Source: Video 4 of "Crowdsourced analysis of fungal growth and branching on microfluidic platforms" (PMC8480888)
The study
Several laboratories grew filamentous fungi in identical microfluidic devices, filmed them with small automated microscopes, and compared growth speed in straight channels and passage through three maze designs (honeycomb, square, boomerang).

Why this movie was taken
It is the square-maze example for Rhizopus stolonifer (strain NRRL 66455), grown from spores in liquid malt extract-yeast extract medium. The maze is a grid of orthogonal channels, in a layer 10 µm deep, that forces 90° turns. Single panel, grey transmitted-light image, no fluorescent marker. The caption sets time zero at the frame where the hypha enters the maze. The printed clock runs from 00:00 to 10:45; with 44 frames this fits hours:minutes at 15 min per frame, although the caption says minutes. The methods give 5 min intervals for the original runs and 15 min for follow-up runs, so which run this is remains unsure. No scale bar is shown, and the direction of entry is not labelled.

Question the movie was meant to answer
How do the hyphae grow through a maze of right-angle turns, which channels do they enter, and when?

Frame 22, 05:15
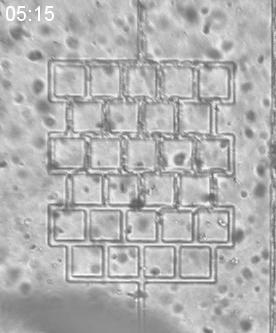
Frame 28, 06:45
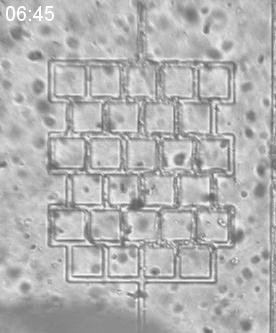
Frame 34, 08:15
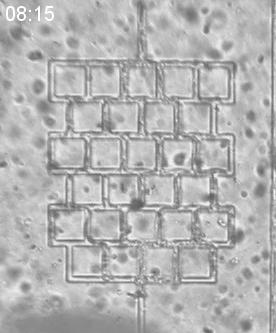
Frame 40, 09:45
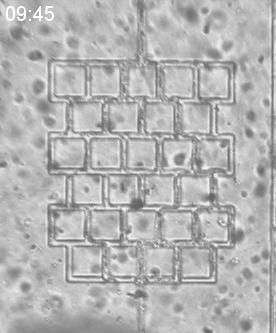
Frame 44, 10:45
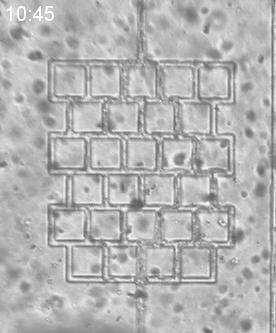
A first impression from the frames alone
Reaching the exit, stalling of the left tip and clearing of the left-hand supply route fall within about 30 min. Seen: growth first occupies the exit mouth at 08:15, the left hypha makes its last visible advance by 08:30, and left-hand channels of rows two to four turn paler between 08:15 and 08:45, with smooth clear tubes replacing grainy contents. Empty channels do not change in parallel. Inference: when one branch gains open space, a largely undivided network might redirect cytoplasm or vesicle supply from a losing route, so tips compete at network scale. Chance coincidence, local vacuolation, or the stall coming first and clearing its own route are equally possible from one movie.

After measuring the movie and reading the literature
No clear supply switch at the exit
In one film of a bread-mould hypha leaving a maze, a rival branch stops about 15 minutes after the exit is entered, but the channels behind it do not detectably clear as a group at that time, so the film does not show that supply was switched from one branch to the other.

Flow was not measurable and the exit was not manipulated, so cause is untested; there is one exit and one left tip.

A Rhizopus hypha fills a square maze, and several branches approach the exit. The first reader saw one branch enter the exit, a left branch stop, and the left channels behind it clear, and suggested that the undivided network moves supply to the winner.

The first two events are real. The central branch fills the junction at 08:00 and the exit mouth by 08:15. The left branch advances until 08:30 and then stays put, about 11 pixels (roughly 20 µm) short of the junction hypha. Stopping is not special to this tip: one on the right halts in a corner before the exit is reached.

The clearing is not supported as a coordinated event. Of 19 left segments, 3 turned both paler and smoother around the exit, against 8 of 48 other old segments; 4 of the 19 had done so about an hour and a half earlier. Shuffling the labels gives p=0.15 for extra brightening and p=0.43 for extra smoothing at frames 35-38. A synthetic clearing is detected in 19 of 19, so a large clearing would have been found.

Some results lean the other way. Left brightening is highest just after exit (p=0.054 at one boundary, 0.34 over all), and 11 of 19 left segments lose texture at frame 38, against 17 of 48. By eye, a few left tubes become smoother. A mild, local effect is not excluded.

The stalled branch keeps changing: turnover goes from 15.4 to 19.0, and from 4.5 to 11.6 in a channel above it, although two nearby channels fall. This is change of visible contents, not flow. The stalled branch also grows smoother by the last frame.

The whole pattern appears in 0 of 2 other Rhizopus movies. In the honeycomb both tips reach the apex together; one arm pales slightly. In the boomerang maze the right half keeps growing after exit, but left-half growth drops, where a branch met the wall.

My inference is that the tip stopped beside a junction already occupied by a sister hypha. An earlier study found that the last 500 µm of Rhizopus stolonifer can sustain its own growth, and withdrawal of cytoplasm from trapped hyphae is known in mycorrhizal fungi. The source paper's figures and text that I read do not report it. Two timings stand; the group clearing and supply switch do not.

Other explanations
1. Supply redirected across the network on exit (about 5%). FOR: exit, then stall within one or two frames; left brightening peaks at 36-37; 11/19 left segments lose texture at 38 against 17/48; left-half growth in S6 falls at exit. AGAINST: no group excess over old channels (3/19 against 8/48); turnover rises in the stalled branch and R5x87; the triad is in 0 of 2 other movies. Turnover is not flow, so this is weak evidence.
2. Stall first, then its route clears by local vacuolation (about 12%). FOR: R2x69 brightens, -33 at frame 33 to -12 at 37; R6x105 itself loses texture late, 27.8 at 35 to 12.7 at 44. AGAINST: R2x69 is far from the tip, was equally pale at frame 26 and is back to -23 at 39; R5x87 becomes grainier at 37-39.
3. Optical cause, focus or the receding shadow (about 3%). FOR: general slow brightening of other segments. AGAINST: empty channels change by under 0.5 at boundaries 35-37, drift 0.1 px.
The cause of the stall inside the best explanation, meeting a sister hypha: FOR, the gap; AGAINST, one case, and in S2 tips reach the same apex.

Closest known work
Nearest: PMC10964749 (passages opened). Arbuscular mycorrhizal hyphae on a chip stop in dead ends and withdraw cytoplasm, sometimes reversibly, leaving empty tubes and septa; it calls retraction common in filamentous fungi. Same: stop in confinement and clearer tubes. Differs: species, septa seen, retraction starts at the trapped tip. Left as new here: only the unproven link to exit entry.
PMC7138781 (passages opened): the apical 500 µm of R. stolonifer sustains growth after laser dissection. Same species; makes a stop within minutes from distant diversion less likely, though the same paper keeps a debate with Trinci's 8.66 mm growth zone.
PMC6775453 (passages opened): nuclei reroute to depleted branches in an oomycete. Similar idea, other organism, labelled nuclei.
PMC6613077 (passages opened): Neurospora space searching in microchannels, cites negative autotropism.
PMC8163874 (passages opened): basidiomycetes in Soil Chips; growth ceases; nothing on clearing in the passages read.

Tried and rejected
Drift or repeated frames: rejected as cause. Group steps in brightness and texture, then permutation and pale-and-smooth counts with a synthetic clearing control: no excess on the left at exit. An early left step in a check (frames 21-25) set aside: shadow and new ingrowth. Turnover before and after: mixed, 10 of 19 up. Other Rhizopus movies: triad 0 of 2. Six literature searches: no report of exit-triggered redirection found, which is not proof of absence.

